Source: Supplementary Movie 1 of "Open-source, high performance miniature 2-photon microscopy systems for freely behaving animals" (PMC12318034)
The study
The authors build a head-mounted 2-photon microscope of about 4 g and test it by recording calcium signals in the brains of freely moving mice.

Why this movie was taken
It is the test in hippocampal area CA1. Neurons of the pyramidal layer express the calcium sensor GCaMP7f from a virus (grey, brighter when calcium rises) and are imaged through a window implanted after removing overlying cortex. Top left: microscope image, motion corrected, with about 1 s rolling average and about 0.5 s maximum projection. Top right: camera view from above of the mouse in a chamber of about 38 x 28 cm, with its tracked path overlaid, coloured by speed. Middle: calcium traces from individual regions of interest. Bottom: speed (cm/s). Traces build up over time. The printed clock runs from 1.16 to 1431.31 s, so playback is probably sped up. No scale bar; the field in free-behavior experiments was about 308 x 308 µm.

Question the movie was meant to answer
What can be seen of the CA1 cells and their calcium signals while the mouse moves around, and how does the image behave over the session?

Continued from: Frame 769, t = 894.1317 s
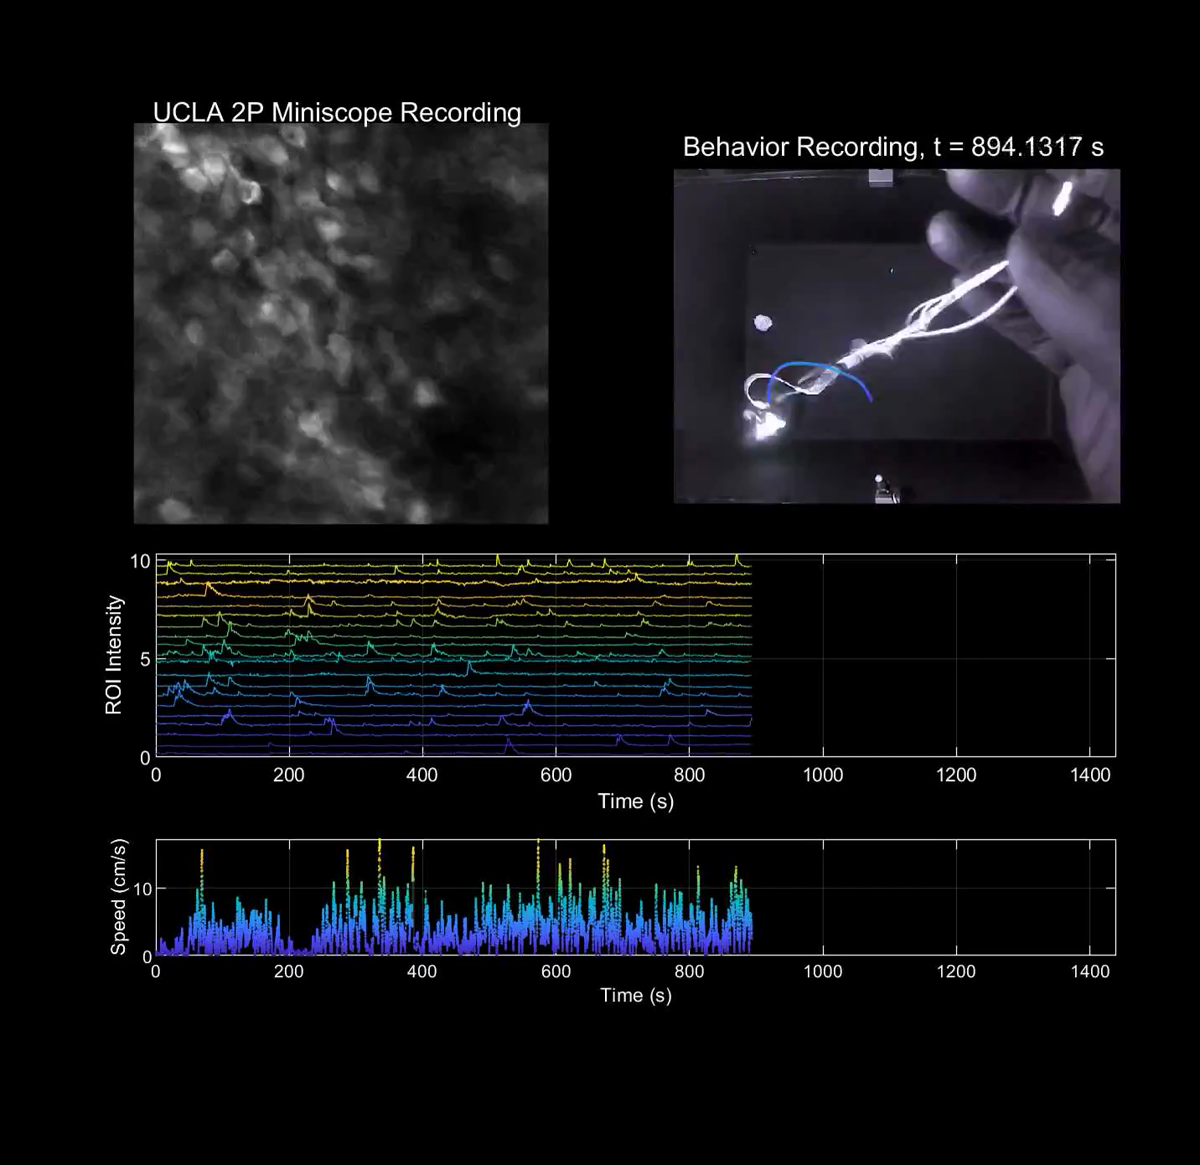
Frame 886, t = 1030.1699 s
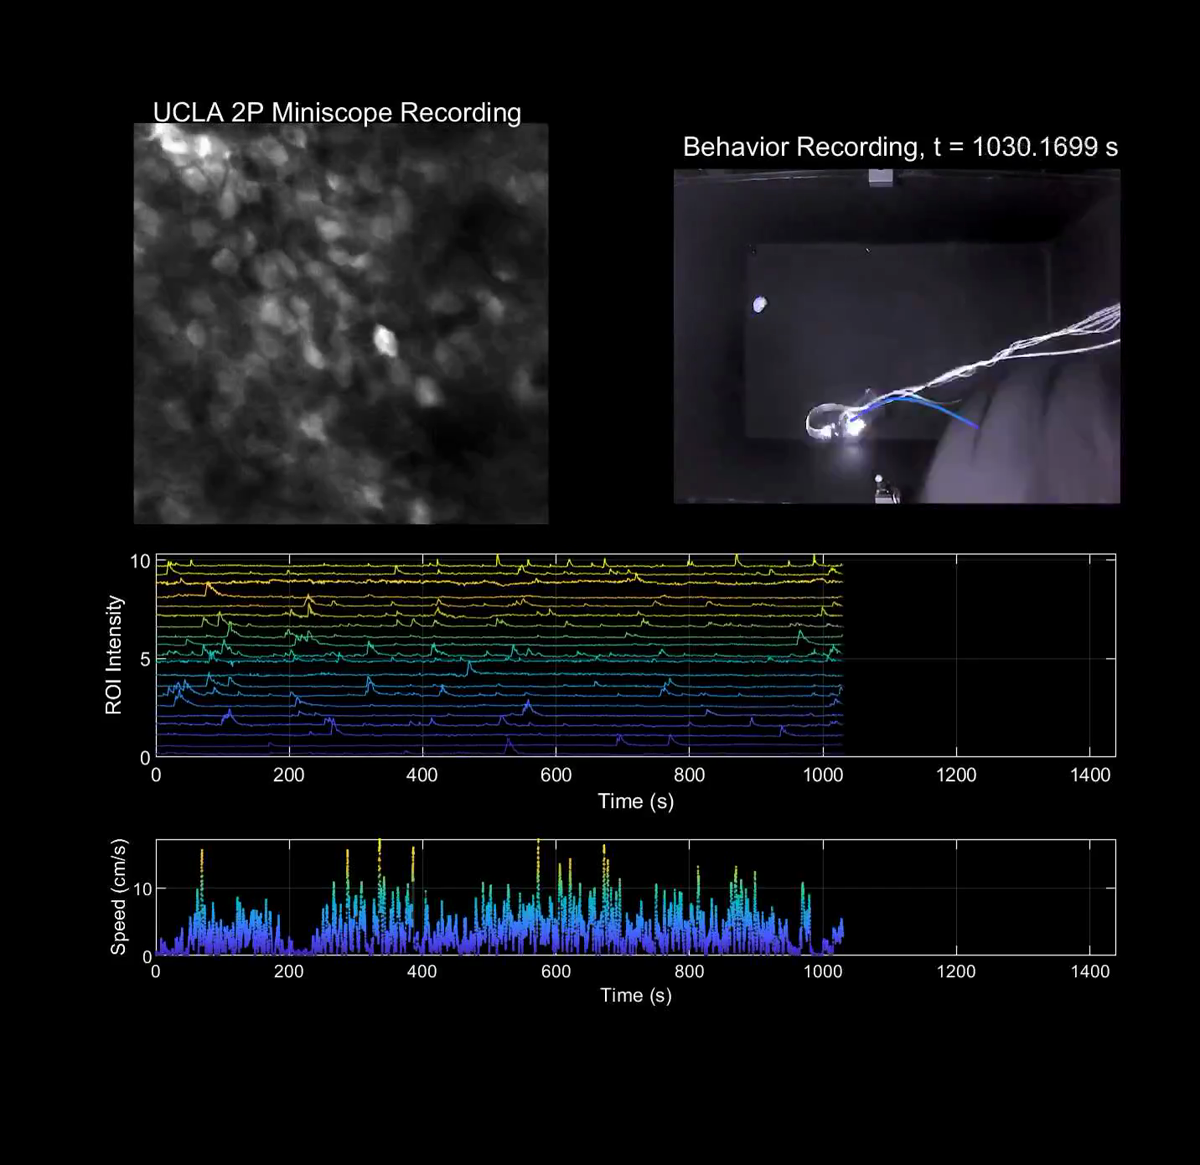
CA1 keeps changing its active cells through slow movement and a long pause, and flares start more often when the mouse is still. A soma on one side of the layer and corner cells flare near 939 s. By 960 s, with the mouse almost still beside a wall, the first has faded, the corner cells are much dimmer and two other somata are bright, so fast running is not needed for this handover. At 963 to 974 s another soma dominates as the mouse moves off.

After a short run the mouse rests in a corner from about 982 to 1010 s. Scattered somata flare in turn near 988, 991 and 999 s, and two traces peak near 1000 s. In both pauses flares begin at roughly 30 per minute across the field, about twice the rate of the preceding walking.

At 1012 to 1020 s, as the mouse begins to stir, several well-separated somata brighten within seconds and several traces rise together. The differences between neighbours favour shared calcium entry, perhaps with arousal, over a focus shift alone. As walking resumes, a soma beyond the centre lights up by 1026 s and stays bright at 1030 s; it had glowed weakly at 985 s. At 918 s the mouse was close to this place, heading the opposite way, and that soma was dim. In other work CA1 fields can depend on direction, but one pass each way, with a hand nearby, cannot show it.

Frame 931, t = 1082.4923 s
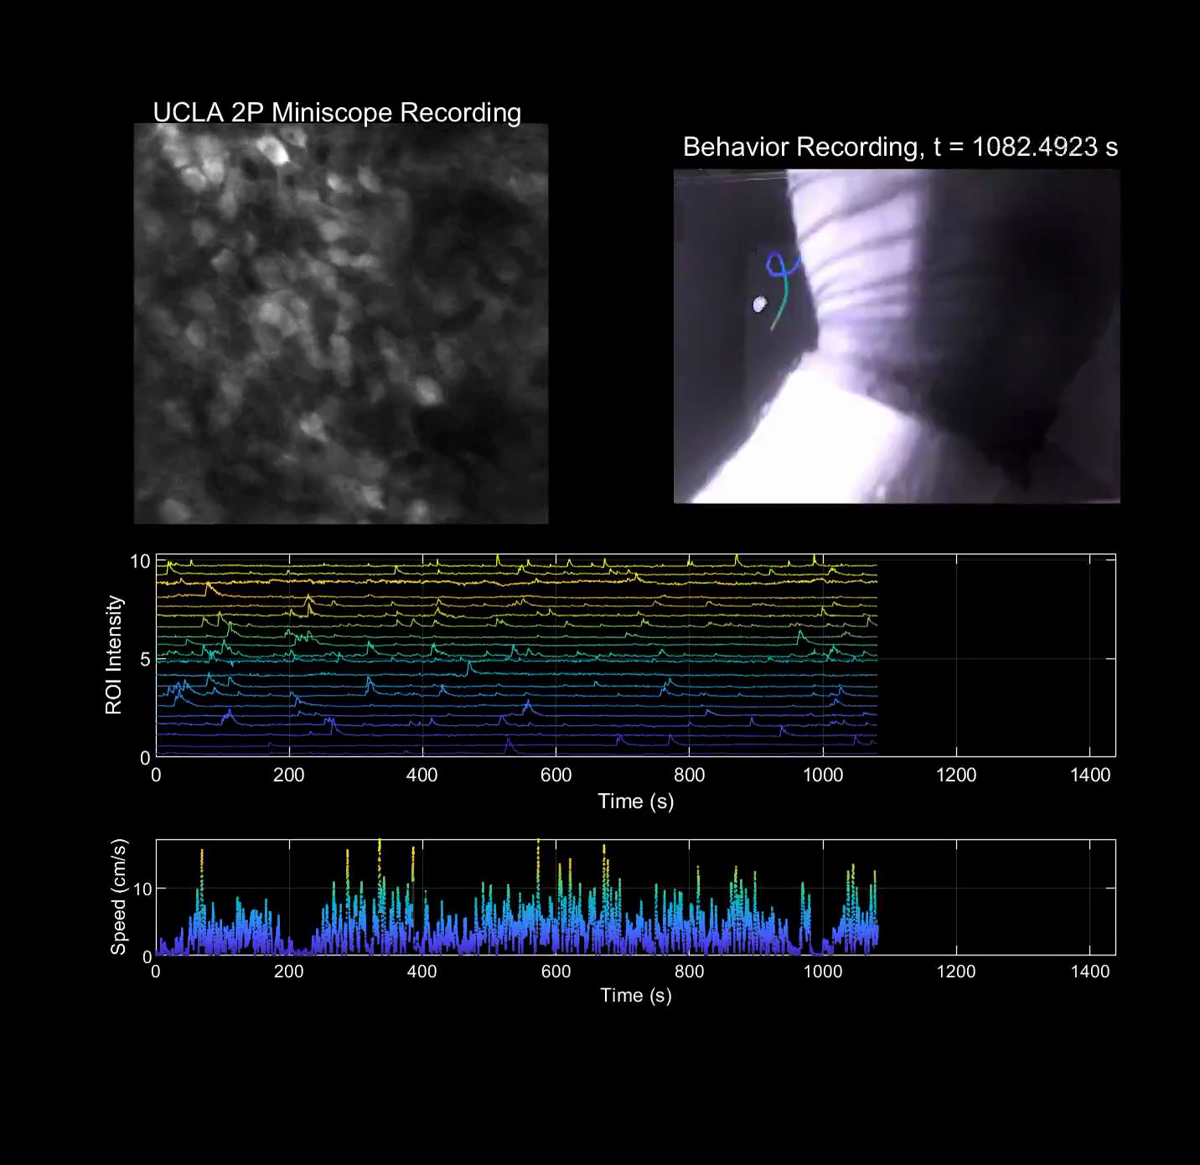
CA1 activity passes through several pyramidal cells as the mouse crosses the chamber, and one fires twice under similar conditions. The soma beyond the centre has faded by 1037 s. Near 1048 s, the soma that had flared near 695 and 772 s, close to the same edge as the corner cluster, glows far above its neighbours as the mouse runs fast from one end of the chamber toward the other. The second-lowest trace rises again with it. The soma falls to a faint glow by 1058 s, with the mouse back at the end it had left, and partly brightens again at 1072 to 1075 s, when the mouse heads the same way again. At 1037 s it was much dimmer near the far wall, with the mouse turning rather than arriving. This hints at direction- or path-dependent firing, and the flare near 772 s also began as the mouse left that same end, but the passes are too few to establish it.

A central soma also flares from about 1069 s, and both are dimmer by 1082 s, when a cell beside the corner cluster stands out. An arm hides the mouse then, so handling cannot be separated from place.

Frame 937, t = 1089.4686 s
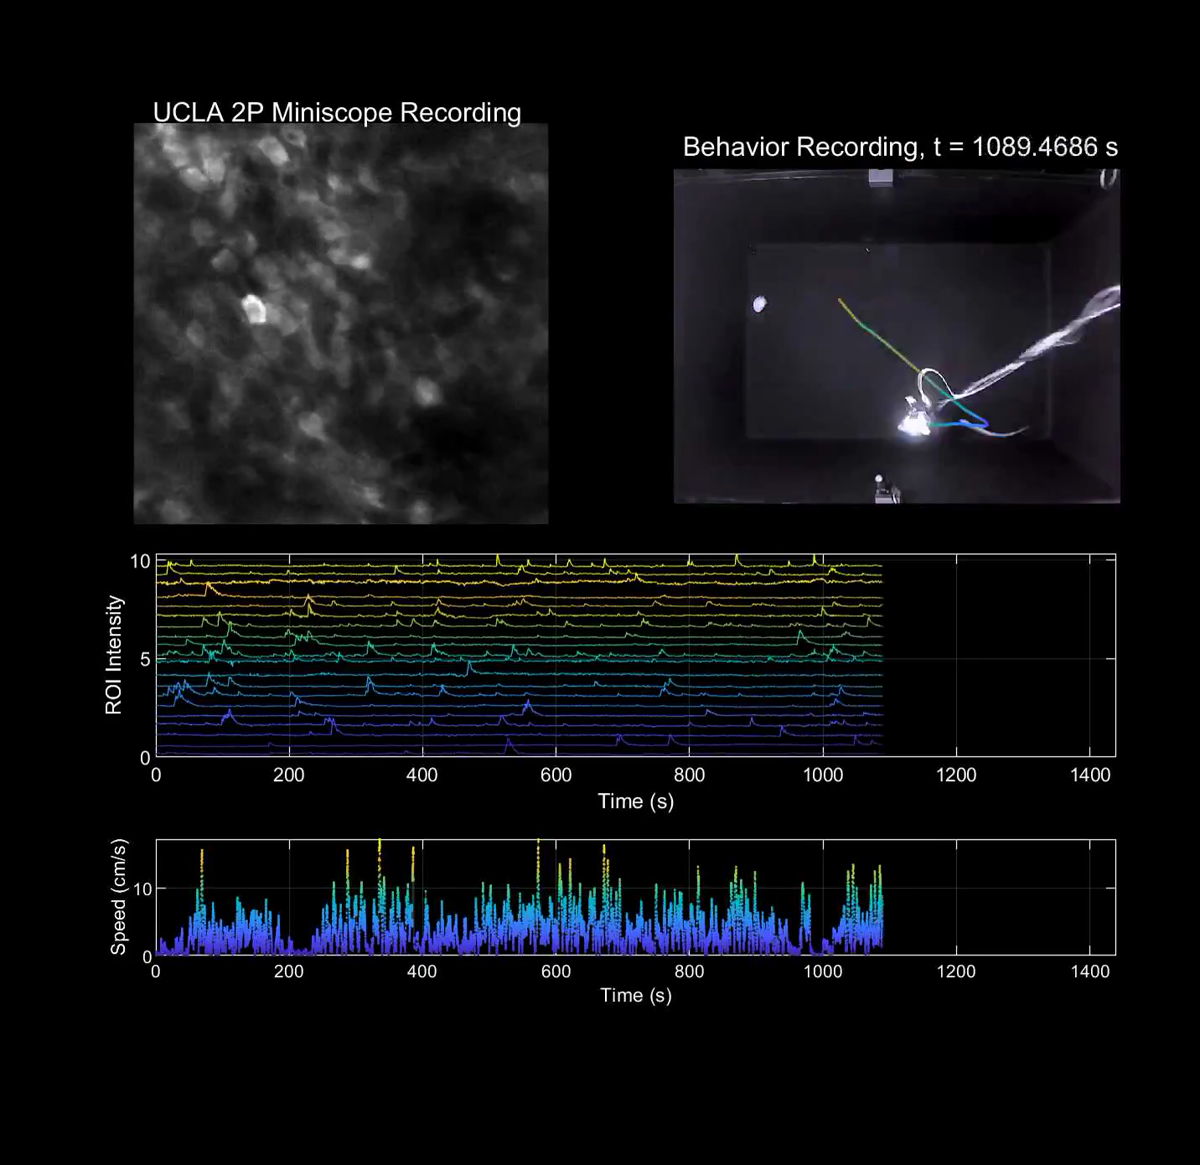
A single CA1 pyramidal cell beside the centre of the layer starts a strong calcium episode within about 3.5 s. Its soma is unremarkable at 1082 and 1086 s, but by 1089 s it is by far the brightest in the field, while its neighbours stay the same or dim slightly. That contrast favours a burst that opened calcium channels in this one cell over a focus shift. The cell beside the corner cluster, bright at 1082 s, has meanwhile weakened, as expected if its firing has ended and calcium is being cleared. No plotted trace rises clearly yet, so this cell may not be among the displayed regions.

The arm has gone by 1089 s and the mouse is visible beside a long wall, having apparently just turned back along it. This same soma flared at 748 and 960 s with the mouse in other parts of the chamber, so entering one fixed place field explains it poorly; the turn or arousal after handling could contribute. The straight, roughly 13 cm/s path segment crossed beneath the arm, so it may be filled in and is weak evidence that running triggered it.

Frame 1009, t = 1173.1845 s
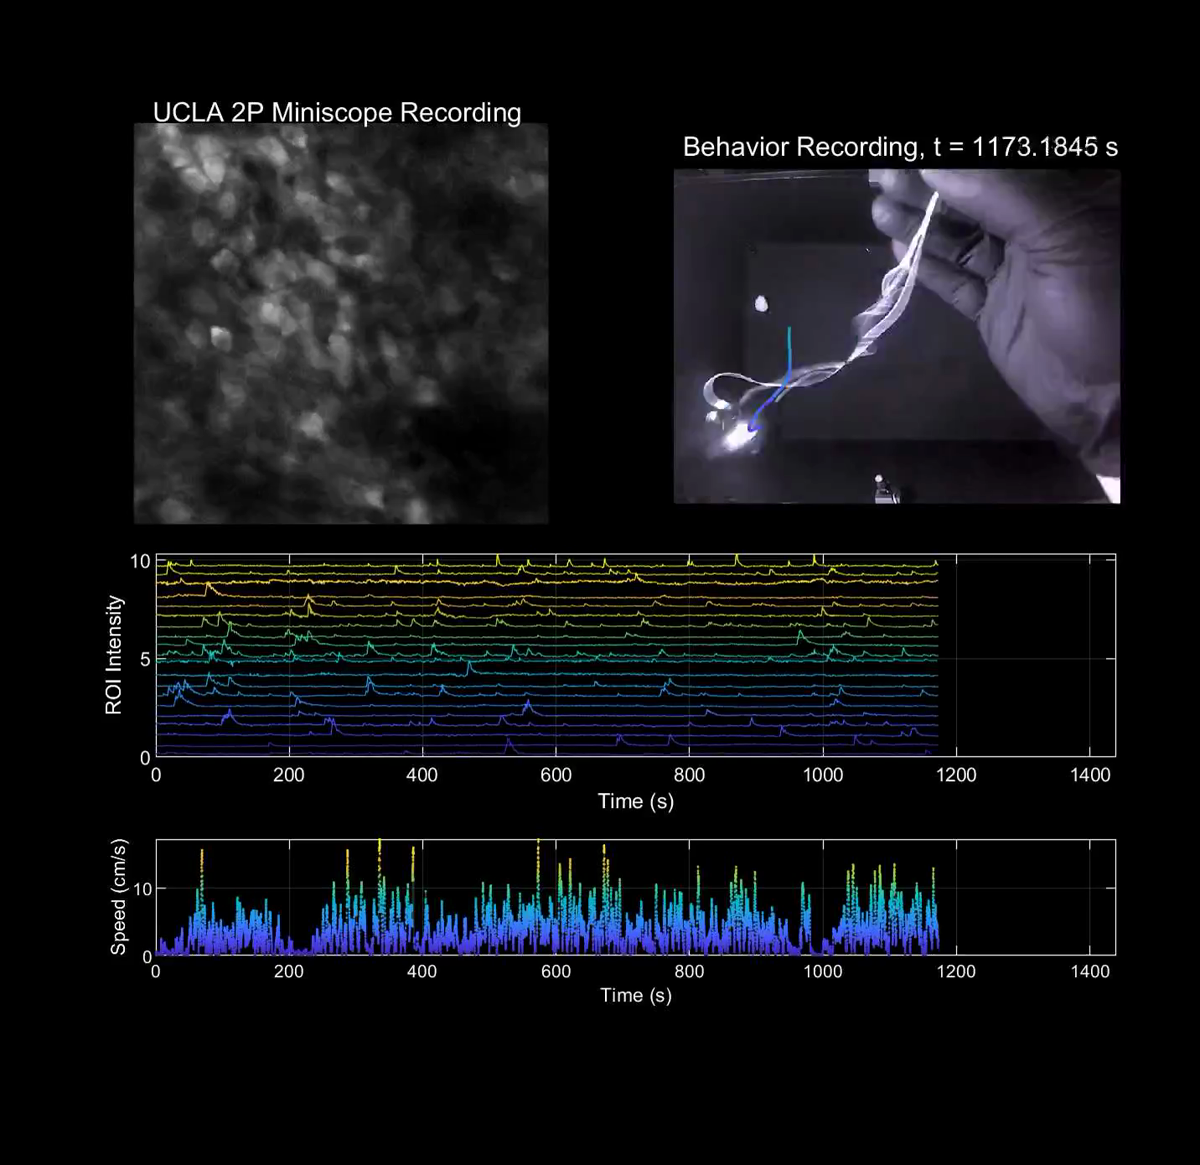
The CA1 soma beside the centre has cleared by about 1099 s, and its episode is not repeated when the mouse comes back. At 1117 s the mouse passes within several centimetres of its 1089 s position, and at 1159 s it nearly matches it, both times moving the same way along the long wall, yet the soma rises little or not at all. This argues against a reliable place field.

After a quiet stretch other cells take turns. A central soma flares near 1120 s. At 1134 to 1138 s the soma that flared at 939 s glows strongly, and the low trace that rose then rises again, so this cell bursts repeatedly. At 1145 s a different soma, between the centre and the corner cluster, flares near one end wall, and a corner-cluster soma follows near 1155 s. A central soma flares near 1166 s.

By 1173 s the soma seen at 870 s brightens about threefold as a hand holds the cable, and the top trace rises with it, again with the mouse near the corner from which it had run at 870 s. The field mean and steady cells barely change, so calcium probably dominates over a slight gain in sharpness. One repeat near the same corner is only a weak hint of place.

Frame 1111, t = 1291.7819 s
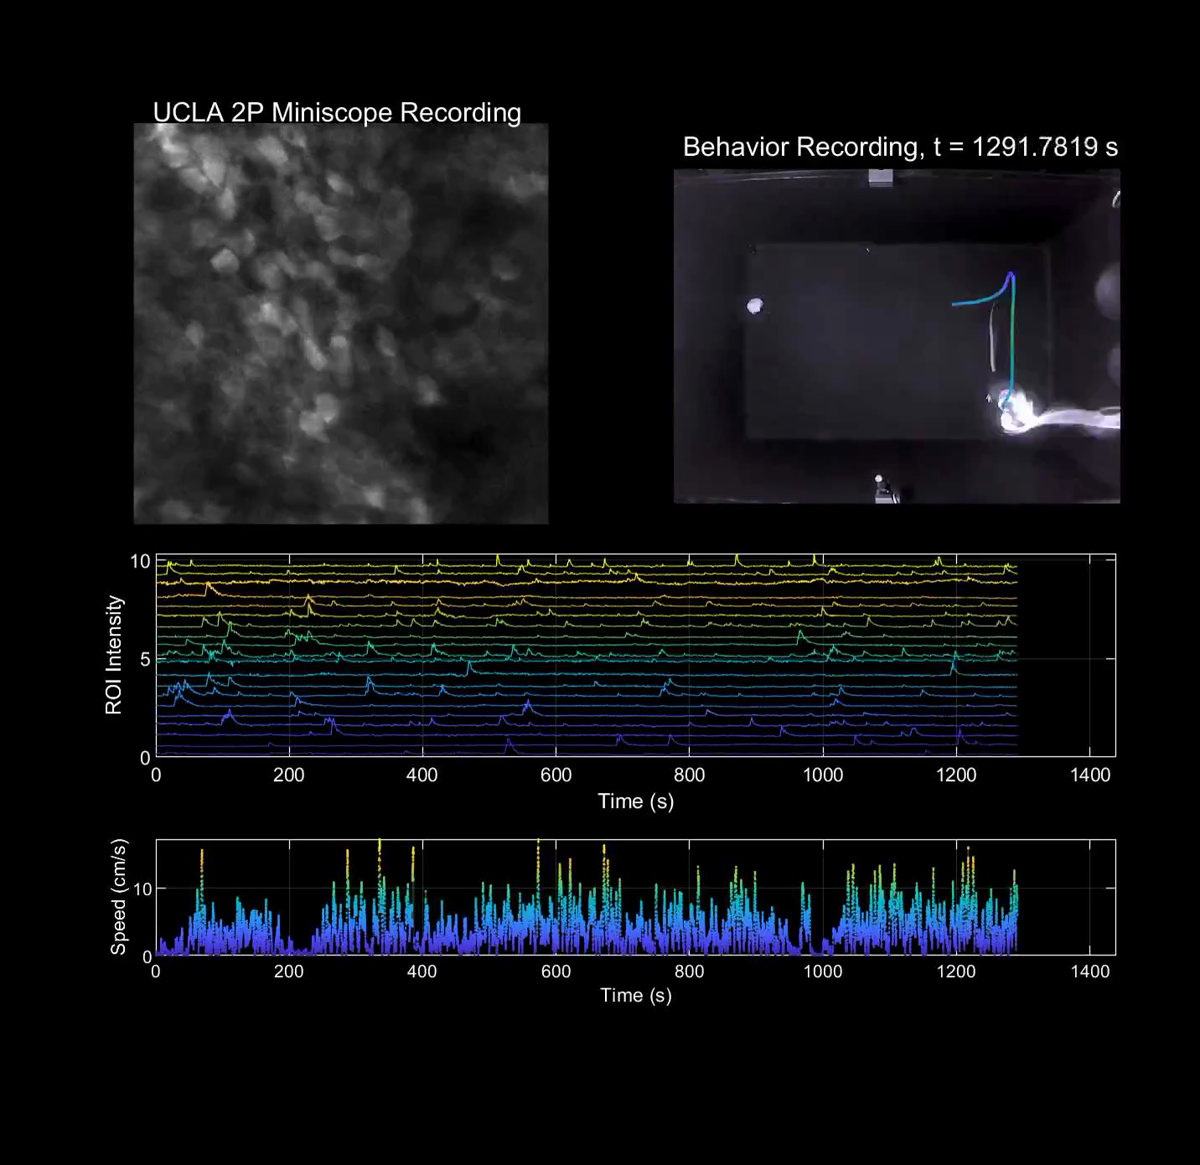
CA1 keeps handing activity between pyramidal cells late in the session. At 1194 s several corner-cluster somata glow strongly, and a spot at another edge of the layer brightens with the trace whose main earlier rise was near 470 s. The spot lies where one lit up then, so the same cell is probably recruited again after about 12 min.

By 1205 s the soma that flared near 695, 772, 1048 and 1072 s flares again with the second-lowest trace, while the mouse is in mid-chamber, having just left one end. It is still glowing, and already declining, when the mouse ends a fast, believable run at an end wall at 1211 s, so that run did not trigger it. As in the earlier flares, the mouse was in or leaving the same end when it began. Being at that end is not enough, because the soma is much dimmer at 1292 s when the mouse is there again. A path-dependent input or simple variability could explain this.

No soma dominates at 1253 s despite the hand holding the cable. A central soma brightens from about 1267 to 1288 s. At 1274 s two more somata flare within one step, one sharply enough to show thin processes, probably dendrites filled with calcium, and both have faded by 1292 s.

